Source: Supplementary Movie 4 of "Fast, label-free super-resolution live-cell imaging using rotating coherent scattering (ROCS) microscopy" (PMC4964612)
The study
The authors build a label-free microscope in which a 488 nm laser beam, totally reflected at the coverslip (TIR), circles through all directions during each camera exposure. The reflected beam is blocked, so the image is dark-field and formed only by scattered light. They test it on living mouse macrophages and on bacteria.

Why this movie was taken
It applies the method to small, fast, unlabelled living cells, the wall-less helical bacterium Spiroplasma melliferum, about 200 nm thin. Several bacteria are filmed at once in a single field. There is no fluorescent marker: brightness reports laser light scattered where the refractive index changes, and the black-blue-white colours are a display scale for intensity. The illuminating field is strongest at the coverslip. Recorded at 100 Hz; 131 frames, with a printed clock from 0.00 to 1.30 s. Scale bar 2 µm. No treatment is stated.

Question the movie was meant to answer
What can be seen of the shape and movement of these bacteria at this frame rate, and how does their appearance depend on their position relative to the coverslip?

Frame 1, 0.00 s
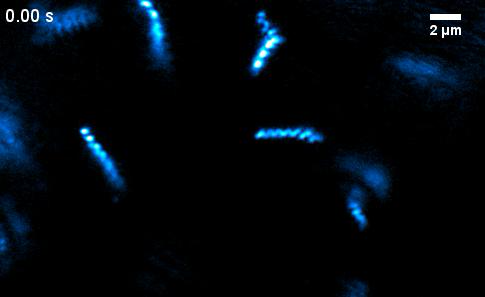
Each cell here is *Spiroplasma melliferum*, a bacterium with no cell wall, only a membrane tube about 200 nm thick wound into a helix. Work on spiroplasmas attributes this shape to an internal ribbon of fibril protein and MreB-family filaments attached along the membrane. They have no flagella. In other studies they swim by switching the handedness of the helix at one end and passing the resulting kink along the body, which rotates the cell against the fluid [PMC8432965]. Sampling every 10 ms should show whether these cells bend, rotate or travel, and how height above the glass alters what is seen.

At the start, several cells hold a regular helix. The nearly straight central cell, about 4 µm long, shows repeated oblique turns, and its sharply angled neighbour has bright scattering spots roughly 0.7 µm apart, plausibly one per turn. That neighbour's bend may be a propagating kink, but a passive bend or two touching cells would look similar in one frame. The cells at left and upper left are beaded at one end and fade toward the other, so they probably tilt away from the coverslip, out of the strongest illumination. The diffuse cells probably lie higher, where defocus blurs their turns. Motility cannot yet be judged.

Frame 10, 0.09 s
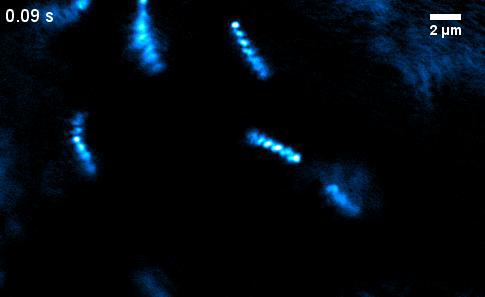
These helices kink and recover within 10–20 ms. The left cell, straight at 0.04 s, is sharply folded at 0.05 s: two straight arms, about 1.8 and 2.8 µm long, meet at roughly 120° with their turns bright. By 0.06 s it is only slightly curved, and by 0.09 s it bends the opposite way. Straight arms on a sharp corner are what a handedness boundary should produce, but a corner seen in one frame cannot be followed. Passive folding or a roll that turns the bend out of view would look similar.

The sharply angled upper cell unbends over the same interval. Its corner lies about 1.8 µm from its upper end at first and only about 1 µm from it at 0.02 s. The cell then becomes an arc and is nearly straight by 0.06 s, its turns still evenly spaced. One continuous cell therefore explains that bend better than two touching cells, and a kink running off the upper end is plausible, though elastic recoil would also fit.

The lower-right cell shortens to about 1 µm and lengthens again, most likely by tipping upright. The central cell pivots while keeping its pitch. Several cells also shift about 1 µm the same way, suggesting fluid flow or stage drift. That shared displacement is not evidence of swimming.

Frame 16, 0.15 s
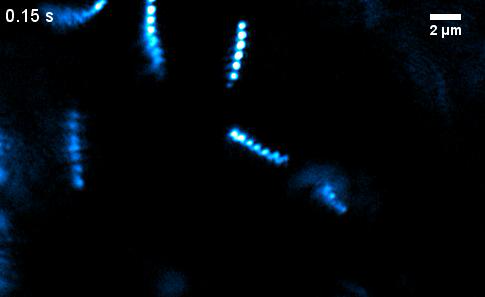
The cells turn on their own schedules, which points to independent body movements more than one flow carrying them all. The upper cell swings steadily clockwise through about 40° in 60 ms, mostly at its lower end. That seems too far for thermal rotation of a 4 µm body, so active bending or local flow is likelier. The central cell also turns clockwise at first, arches near 0.13 s, then swings back as the upper cell carries on. Several cells still drift about 0.5–1 µm the same way, so swimming remains unproven, and no kink can be followed from end to end.

Height explains much of the brightness change. The upper cell lights up along most of its length from 0.10 s, probably by settling flat against the glass, and its turns measure about 0.65 µm apart. The central cell's brighter end switches, consistent with a see-saw tilt. The left cell straightens, and its apparent lengthening to about 5 µm probably reflects a flatter posture.

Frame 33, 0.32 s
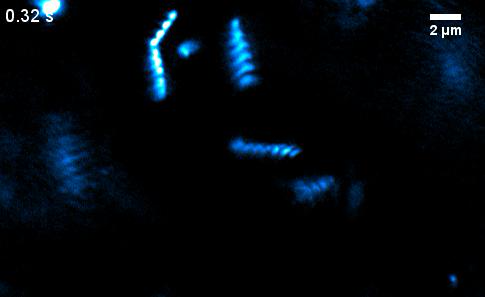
The long cell beside the upper cell kinks sharply, another sign that these bodies change their own shape. By 0.26–0.27 s its bright upper part meets a raised, blurred lower part at an angle. The cell breaks up optically around 0.29–0.30 s, and by 0.32 s two straight arms, about 2 and 3.5 µm long, meet at roughly 140° with turns bright along most of the length. A straight-armed kink is what a handedness boundary should produce, but a local bend fits too. When the corner can be measured, it stays about 2–2.5 µm from the upper end, so no travel is shown.

The left cell also folds near mid-body at 0.22–0.24 s, its two parts at different brightness and so probably at different heights, before fading into a diffuse, striped blur. The upper cell finishes its clockwise swing at 0.18 s, then turns back about 50° while its compact spots widen into dim stripes, probably as it leaves the glass. The central cell also turns counterclockwise, so shared flow is likelier than I judged earlier. The central and upper cells end almost where they began, pivoting without net travel.

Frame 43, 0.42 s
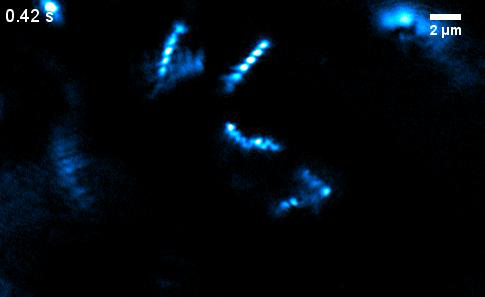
Two cells now show kinks that shift along the body, the movement expected of a handedness boundary. The long cell's corner lies about 2.2 µm from its upper end at 0.32 s, 1.7 µm at 0.34 s, 1.2 µm at 0.35 s and 0.7 µm at 0.36 s, and the cell is straight at 0.37 s. The kink therefore probably runs off that end, at roughly 35–40 µm/s.

The central cell is straight at 0.35 s but has two straight arms by 0.37 s, and the corner shifts from about 1.3 to 1.9 µm from its left end by 0.39 s, roughly 30 µm/s. In all three of those frames the oblique turns slant one way in the short arm and the other way in the long arm, whereas both halves of the straight cell usually slant alike. A switch of handedness at the corner is therefore likely, though the short arm holds only about three turns and tilt can alter the slant. After the cell looks broken up at 0.40 s, an opposite corner appears about 1.6 µm from the left end at 0.41 s and 2 µm at 0.42 s. It could be the second kink of a pair, or half a roll of a fixed bend. Both speeds exceed the 12 µm/s measured for kinks in *S. citri* [PMC9663586], so tilt may exaggerate them.

The long cell's lower end then lifts and fades. Beside it, a compact spot opens into a striped body, probably an upright cell tipping over. The upper cell swings about 50° clockwise and settles closer to the glass. The lower cell ends sharply folded, though two overlapping cells remain possible.

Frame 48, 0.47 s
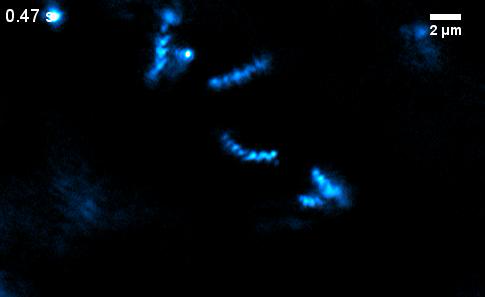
The central cell probably carries a pair of kinks rather than one bend that rolls. At 0.43 s a short offset segment, about 0.8 µm long, joins two roughly parallel arms. The leading corner lies about 1 µm from the right end and the opposite corner about 2.1 µm from the left. Both are farther along than when they first appeared near the left end, as expected if the first kink switches handedness and a second restores it behind; kink pairs are the swimming stroke described for spiroplasmas [PMC5289999]. The passage is not clean, because at 0.44–0.45 s only the leading corner remains, about 1.5 µm from the right end, and its distance does not fall steadily. By 0.46 s the cell is nearly straight, and by 0.47 s a new bend lies about 2 µm from the left end. Rolling would also reverse the bend, but one turn in about 50 ms is faster than the roughly 12 turns per second measured in another *Spiroplasma* [PMC9710875], and a rolling bend would not by itself show two corners at once.

The upper cell turns about 30° clockwise. Its compact spots give way to dim stripes between 0.45 and 0.46 s, probably as it lifts, while its pitch holds. The long cell's neighbour shrinks to a bright spot, probably tipping upright again, and the left cell fades, likely rising. The lower fold persists but sometimes shows a gap, so two cells remain possible.

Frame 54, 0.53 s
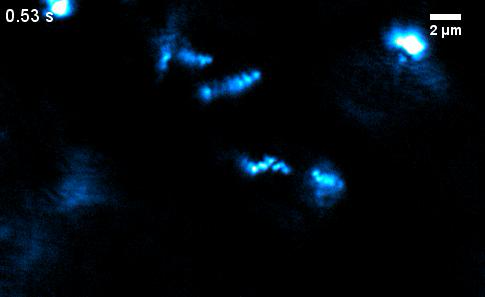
The lower cell's free arm swings like a jointed lever, about 80° counterclockwise in 20–30 ms, while the bright part beside it barely moves. The arm stays attached at 0.49–0.50 s with its turns resolved, favouring one hinged cell over two. It then dims and shrinks, probably lifting.

The central cell gives further evidence against steady rolling, because its bend keeps the same sense from 0.47 to about 0.52 s. The corner recedes from about 2 to 2.6 µm from the right end, roughly 12–16 µm/s, close to the 12 µm/s measured for kinks in *S. citri* [PMC9663586]. That could be a travelling kink, but the left arm fades as it rises, so tilt could mimic this. At 0.53 s a second, opposite bend appears.

The upper cell nearly vanishes at 0.49 s, returns as broad stripes and sharpens by 0.53 s, consistent with leaving and reapproaching the glass with its helix intact. The long cell's neighbour tips flat and meets its lower end, so it may be a folded arm of that cell. The upper-right cell brightens strongly, probably as one end nears the glass.

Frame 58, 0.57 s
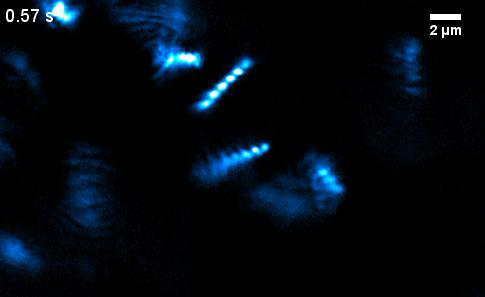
The central cell straightens within about 10 ms. At 0.54 s its right end hooks sharply, yet by 0.55 s that end is straight, with a gentle curve left at the other. The first corner may still be moving away from the right end, as a travelling kink would, but the second stays about 1.5 µm from it before vanishing. Elastic recoil is therefore as plausible as a kink running off the end.

Once straight, the central cell probably tilts: compact spots at its right end broaden into dim stripes toward the left as the body rises from the glass. The upper cell turns about 25° counterclockwise, mostly by 0.55 s, and seems to land right end first. By 0.57 s it lies flat after a brief arc, its turns regular at about 0.7 µm, so bending leaves the helix intact.

The upper-right cell dims abruptly, probably lifting. A diffuse body appears beside the lower cell, perhaps its free arm or another cell. Several cells shift leftward, so swimming remains unproven.

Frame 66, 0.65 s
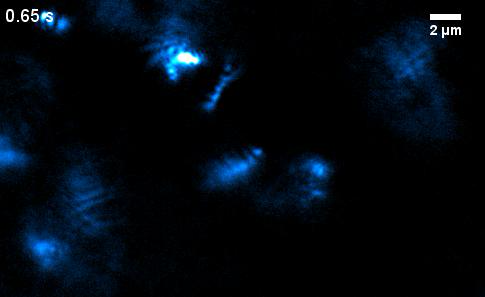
The upper cell now rocks and flexes out of the plane of the glass. It lies flat until 0.58 s, then its lower end lifts, dimming and broadening at 0.60–0.61 s. At 0.62 s the middle is compact while both ends are broad, which a simply tilted straight rod would not readily give, so the cell is probably bowed with its middle nearest the glass. By 0.64–0.65 s the lower end is compact and the upper end splays. Contact thus shifts about 2 µm along the body in 40 ms. A bending wave could do this, but so could rocking of a flexible helix. The cell turns only about 15° counterclockwise, and it ends dim yet still resolved, probably just above the strongest evanescent field.

The central cell keeps its right end lowest without a kink, until most turns blur at 0.65 s as it rises or steepens. The lower cell alternates between spots, rings and diffuse patches, probably standing upright. The upper-right cell spreads and fades, probably leaving the glass.

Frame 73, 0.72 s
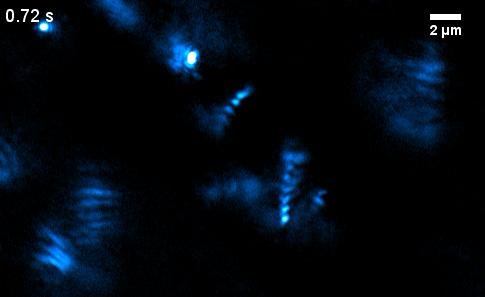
A second cell is probably present at the lower fold, so I now doubt that a single hinged cell explains it. By 0.70 s a helix about 5 µm long lies near the glass with its turns resolved and its lower end most compact. Beside it a small bright spot stays separate through 0.72 s, probably a neighbour standing nearly upright, though a lifted link between them cannot be excluded.

The upper cell now reverses its contact with the glass. Its compact turns sit mid-body at 0.67–0.68 s and toward the upper end by 0.71–0.72 s, while its lower end fans out as it lifts. This return favours rocking over a one-way bending wave. The upper and central cells both shift about 1 µm downward while the bright patch at the long cell barely moves, pointing to local flow more than stage drift. The long cell and its neighbour now merge in that patch, so which of them carries the brightest spot is uncertain.

The left cell sharpens into broad stripes about 0.7 µm apart, matching the pitch of cells at the glass, so a lifted helix can still show its turns. The upper-right cell's stripes are coarser, about 0.9–1 µm, so they probably do not report its pitch faithfully.

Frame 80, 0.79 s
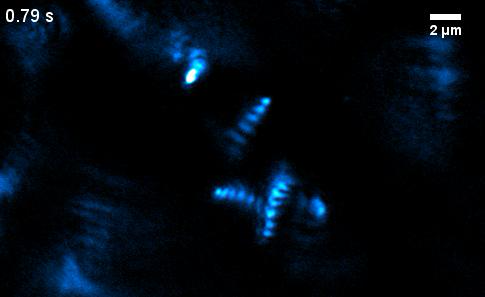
The central cell swaps which end is nearest the glass, as a see-saw tilt would. At 0.72 s it is diffuse; by 0.74 s its left tip is compact and bright, and by 0.79 s several turns are resolved behind that tip. Before it blurred, its right end was lowest.

The lower cell flexes near mid-body at 0.74 s, then relaxes through a shallow arc as it turns about 15–20° clockwise, its turns still evenly spaced. The bend is too brief to identify as a kink. Its small neighbour opens at 0.74 s into a striped segment across a dark gap, then shrinks again, strengthening the case for a separate, tipping cell.

The upper cell rises and dims along its whole length by 0.77 s, then returns straight, with stripes widening away from its low upper tip. It and the lower cell both shift about 1 µm downward but diverge sideways, so uniform flow alone cannot explain their motion. The left and upper-right cells fade, probably moving farther from the glass.

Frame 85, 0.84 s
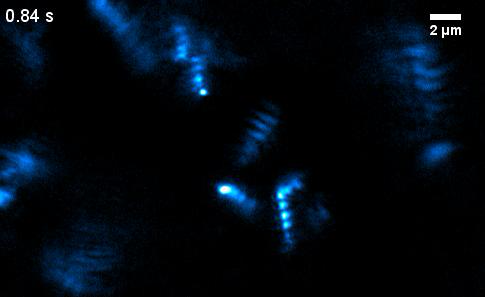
The lower cell now forms a sharp kink, the geometry expected at a handedness boundary, though local flexing could also produce it. Its upper end curves aside at 0.80 s, the body straightens at 0.81 s and bends again at 0.82 s. By 0.83–0.84 s two straight arms meet at about 120–130°, with turns resolved in both. The corner lies about 1.1, then 2.4, then 1.6 µm from the upper end, so no one-way travel is shown, and tilt probably distorts these lengths. The small neighbour dims independently, probably rising, which again favours a separate cell.

The central cell turns about 20° clockwise, mostly by 0.81 s. Its left tip then brightens as the rest shortens and blurs, so it probably steepens on that tip. The upper cell's top end alternates between compact and broad before the whole cell dims, consistent with rocking and then lifting. Beside the long cell, the bright spot opens into beads, leaving two offset, nearly parallel segments: a kink pair or two cells.

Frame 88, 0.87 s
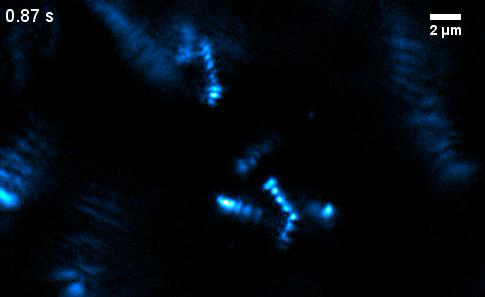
The lower cell reverses its kink within about 20 ms. Through 0.85 s the corner lies about 1.7 µm from the upper end, it looks nearly straight at 0.86 s, and by 0.87 s arms of about 2.6 and 1.9 µm meet near 125°, bent the other way. The straight view is only about 3.5 µm long, as expected if a fixed kink rolls half a turn and passes edge-on. Unbending and rebending, or a second kink, could also do this. One travelling corner would need about 45 µm/s, so I would not read this as kink propagation.

Its small neighbour brightens again, probably nearing the glass. The central cell turns about 15° counterclockwise and shows more turns behind its tip, so it is probably tipping flatter. The upper cell swings about 20° clockwise, mostly by 0.85 s, and its lower end becomes the more compact one, continuing the rocking.

Beside the long cell, the lower segment straightens, then lies partly alongside the upper one, which favours two cells over my suggested kink pair.

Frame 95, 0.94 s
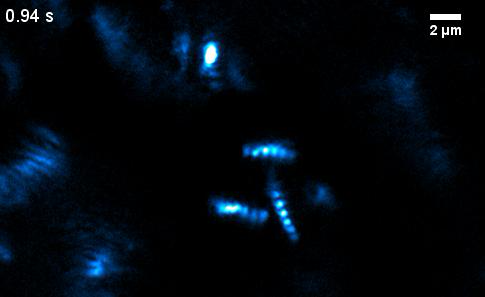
The lower cell loses its kink off its upper end within 30 ms. The corner lies about 2.8 µm from that end at 0.87 s, 1.5 µm at 0.88 s and only the tip is hooked at 0.89 s. By 0.90 s the cell is straight, its turns evenly spaced. The passage is one-way, as in the long cell's earlier kink, but more than 100 µm/s is about ten times the kink speeds reported elsewhere, so recoil combined with rolling or tilting is likelier than ordinary kink propagation. The cell then turns about 20° counterclockwise, and its upper end fades as it probably lifts.

The upper cell swings about 40° clockwise, mostly by 0.89 s, then brightens along its whole length in the final 10 ms, probably dropping flat near the glass. Of the two segments above it, the lower one, which I call the long cell from here, may be that cell or its former neighbour. Its contact passes from its lower to its upper end, which shortens into an intense spot at 0.94 s, probably by tipping steeply. The central cell arches and partly straightens. The small neighbour fades, probably rising.

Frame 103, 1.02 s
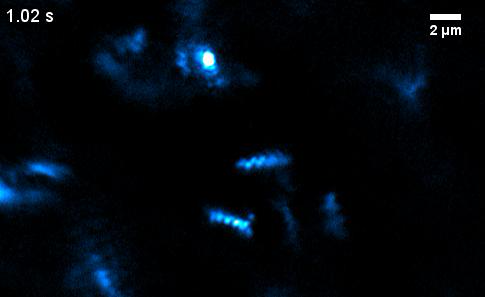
The central cell probably folds its right tip within the last 10 ms. It first turns about 15° clockwise, mostly by 0.97 s, and its right tip becomes compact as it nears the glass. At 1.02 s the body looks shortened from about 4 to 3.3 µm, with a small spot about 1 µm to the side of its right end. A kink starting there would fit, but so would a passive hook, and its travel is not yet visible.

The lower cell loses brightness from its upper end downward after 0.97 s and is barely visible by 1.02 s, still slender and wavy, so it is probably lifting. Its small neighbour instead opens from a spot at 0.97 s into a striped body about 3 µm long, strongly favouring a separate, tipping cell.

The upper cell unbends by 0.97 s, turns about 15° counterclockwise and rocks, ending left end lowest. The long cell briefly lengthens into beads, then shrinks to an intense spot again, probably standing nearly upright.

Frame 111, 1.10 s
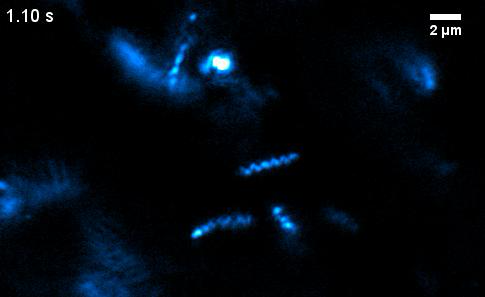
The lower cell returns to the glass upper end first, so its earlier fading was probably lifting, not loss of structure. It brightens from about 1.03 s, and by 1.10 s its upper 2 µm shows compact turns while the lower part stays faint and presumably raised. Its neighbour dims from 1.07 s, probably rising independently.

The central cell folds its right tip again. The side spot is gone by 1.03 s, and the body stays nearly straight until 1.07 s with that tip brightest, probably lowest. At 1.08 s the last 0.6 µm hooks sharply, to the same side as the earlier spot, and at 1.09 s the hook is gone while a bend lies mid-body, about 2 µm from the left end. A kink entering at the tip could do this, but the later bend has the opposite sense and travel between them is not seen, so repeated passive flexing remains possible. The brightest contact then moves from right tip to left, as in its earlier see-saw tilts.

The upper cell arches at 1.05 s, relaxes, and by 1.10 s lies flat in a crisp zigzag, its helix intact.

A faint arc briefly links the long cell to the segment beside it at 1.06 s, but that segment then extends away as thin beads, again favouring two cells.

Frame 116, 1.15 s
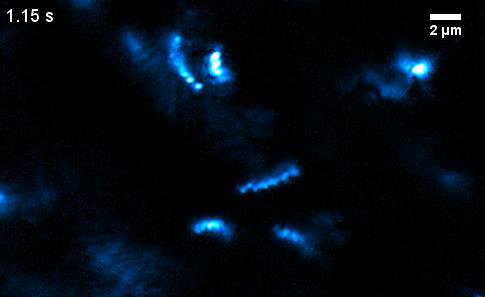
The segment beside the long cell swings about 50° counterclockwise and lands lower end first. It lifts into a dim stripe by 1.12 s, shows four compact turns about 0.6 µm apart at 1.14 s, then curves as its upper end remains raised. The long cell meanwhile opens briefly into beads at 1.12 s and collapses into a bright spot. Their separate movements across a dark gap again favour two cells.

The central cell keeps its arch, but its projected length falls from about 4 to 2.6 µm as it brightens. Probably it steepens with the right arm lifted; the same sense of bend for 50 ms gives no sign of rolling here. The lower cell shrinks, then reopens as stripes, probably tipping up and flattening.

The upper cell stays flat, its turns resolved, while drifting about 1 µm downward; its right end begins to lift at 1.15 s. The central cell's height in the field barely changes, so whole-stage drift cannot explain this. Local flow could, and swimming remains unproven.

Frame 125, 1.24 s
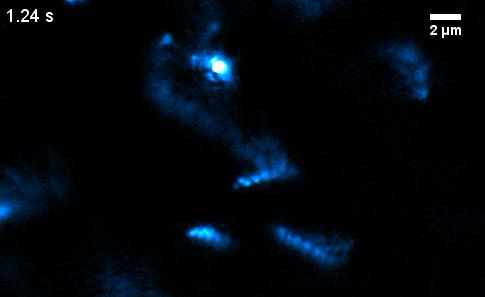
A long, raised body probably descends toward the glass and passes over or beside the upper cell. It is only a faint band beside the long cell at 1.18 s, but by 1.24 s it curves for about 12 µm to the upper cell's right end. That is long for one of these cells, so it may be several end to end, and contact with the upper cell cannot be told from overlap at different heights.

The segment beside the long cell keeps compact turns at 1.16 s, then shrinks to a spot by 1.20 s, probably tipping upright. At 1.18 s its lower end meets the long cell in a V, so a fold in one cell is possible again.

The central cell shortens further at 1.18 s and is straight by 1.20 s, with left-end turns resolved. The lower cell extends to about 5 µm as more turns resolve, probably lying flatter. The upper cell lifts its right end, bows at 1.20–1.21 s and straightens at 1.22 s, but travels under 0.5 µm, so bending yields no clear swimming.

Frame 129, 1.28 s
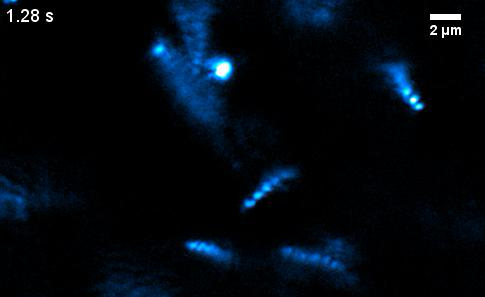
The upper cell pivots about its right end, turning roughly 20° counterclockwise as its left tip sweeps about 1.4 µm. Its turns stay resolved, and a slight bend with a dimmer right end at 1.28 s suggests that end is lifting. The raised band reaching it breaks up at 1.25–1.26 s and is almost gone by 1.27 s. A diffuse body about 6 µm long remains near the long cell, so my 12 µm body was probably two or more overlapping cells. The upper cell keeps its length, with no sign of lasting attachment.

The long cell opens into beads at 1.26 s, then shrinks to a bright spot, continuing its tipping. The upper-right cell probably tilts its lower end onto the glass, where turns about 0.6 µm apart become visible. The central cell steepens, then flattens by 1.27 s. The lower cell's far end forks into stripes, possibly a raised arm or its overlapping neighbour. Both shift about 1 µm downward while the long cell barely moves, favouring local flow over swimming.

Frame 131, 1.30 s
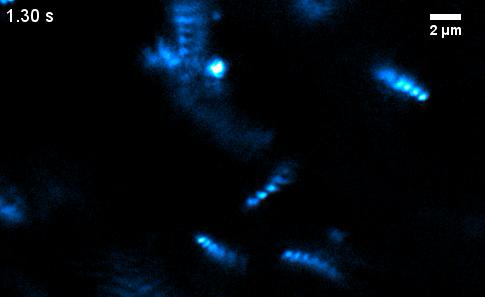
The upper-right cell swings about 25° counterclockwise, mostly within the first 10 ms, and its hooked upper end straightens. It now measures about 3.7 µm, with turns roughly 0.6 µm apart fading away from its lower tip, so it probably tipped flatter.

The lower cell arches while its neighbour shrinks to a faint spot across a dark gap, so the fork was more likely overlap than a raised arm. The central cell turns about 15° clockwise, its left tip still compact. The upper cell straightens at 1.29 s, then its right end splays as it lifts. Above the long cell, a dim raised body resolves stripes about 0.65 µm apart.

Over 1.3 s, the cells keep their helical pitch while bending, pivoting and tilting, with compact turns near the glass and stripes or blur above it. Some kinks shift along a cell or run off its end, and one probably marks a change of handedness, but none is followed from one end to the other. Kinking is therefore probably active, while swimming by these cells remains plausible but unproven here.

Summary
*Spiroplasma melliferum* lacks a cell wall. Other work attributes its helix to fibril and MreB-family filaments, and its swimming to kinks that switch handedness [PMC8432965]. Here the cells behave as flexible helices that keep a pitch of about 0.6–0.7 µm while they bend, pivot and tilt within tens of milliseconds. The left cell is sharply kinked at 0.05 s, and the upper cell unbends by 0.06 s. The long cell's kink, visible from about 0.26 s, probably runs off its upper end between 0.32 and 0.37 s. In the central cell a corner forms near the left end by 0.37 s and shifts inward, and by 0.43 s two opposite corners are present, the geometry of a kink pair. The lower cell kinks at 0.83 s, is bent the opposite way at 0.87 s and is straight by 0.90 s. Cells also rise, return and probably stand upright. The central and upper cells each end about 9 µm from their starting points after 1.3 s, but along directions about 30° apart and at different times, so my earlier remark on pivoting without net travel holds only for short intervals. Flow probably contributes much of this displacement. Kinking is probably active, but swimming is unproven.

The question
The movie answers this partly. Shape is clear: single turns are resolved at 0.00, 0.47 and 1.02 s. At 100 Hz, bending, rotation in the image plane and tilting can be followed from frame to frame. Kinks are visible and some shift toward an end, at apparent speeds of about 12–40 µm/s against 12 µm/s measured in *S. citri* [PMC9663586]. None is followed from one end to the other, and tilt can distort these values. In the central cell at 0.37–0.39 s the turns slant oppositely on the two sides of the kink, which supports a handedness switch without proving it. Swimming cannot be separated from flow. The dependence on height is consistent: turns probably near the glass are compact and bright, while lifted parts broaden into dim stripes or blur (0.79 s, upper cell; 1.30 s, upper-right cell). Stripes of lifted cells do not always report the true pitch. Height itself is inferred, not measured.

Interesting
1. The upper cell moves about 3 µm between 0.72 and 0.87 s, roughly 20 µm/s, while dim and striped, as the central cell moves only about 1 µm. Swimming speeds reported elsewhere reach about 5 µm/s, so faster flow higher above the glass is a likely cause (fairly confident about the motion, less about its cause). Tracer beads and non-motile cells in the same chamber would test this.

2. The bright spot near the long cell shifts only about 0.7 µm between the 1.02 and 1.30 s frames, while the central and upper cells move about 2 µm. A tip may adhere briefly while the body stands upright (low confidence; the long cell and its neighbour could not be told apart after about 0.65 s). Three-dimensional imaging, with adhesive and passivated glass compared, would test it.

3. Pitch survives sharp bends, and kinked arms stay straight, with opposite turn slants across one kink. Deformation may concentrate at short handedness-switching or compliant joints in a stiffer cytoskeletal helix (moderate for pitch, low to moderate for mechanism). Faster imaging that resolves handedness, in energy-depleted cells and fibril or MreB mutants, could separate active switching from passive bending.

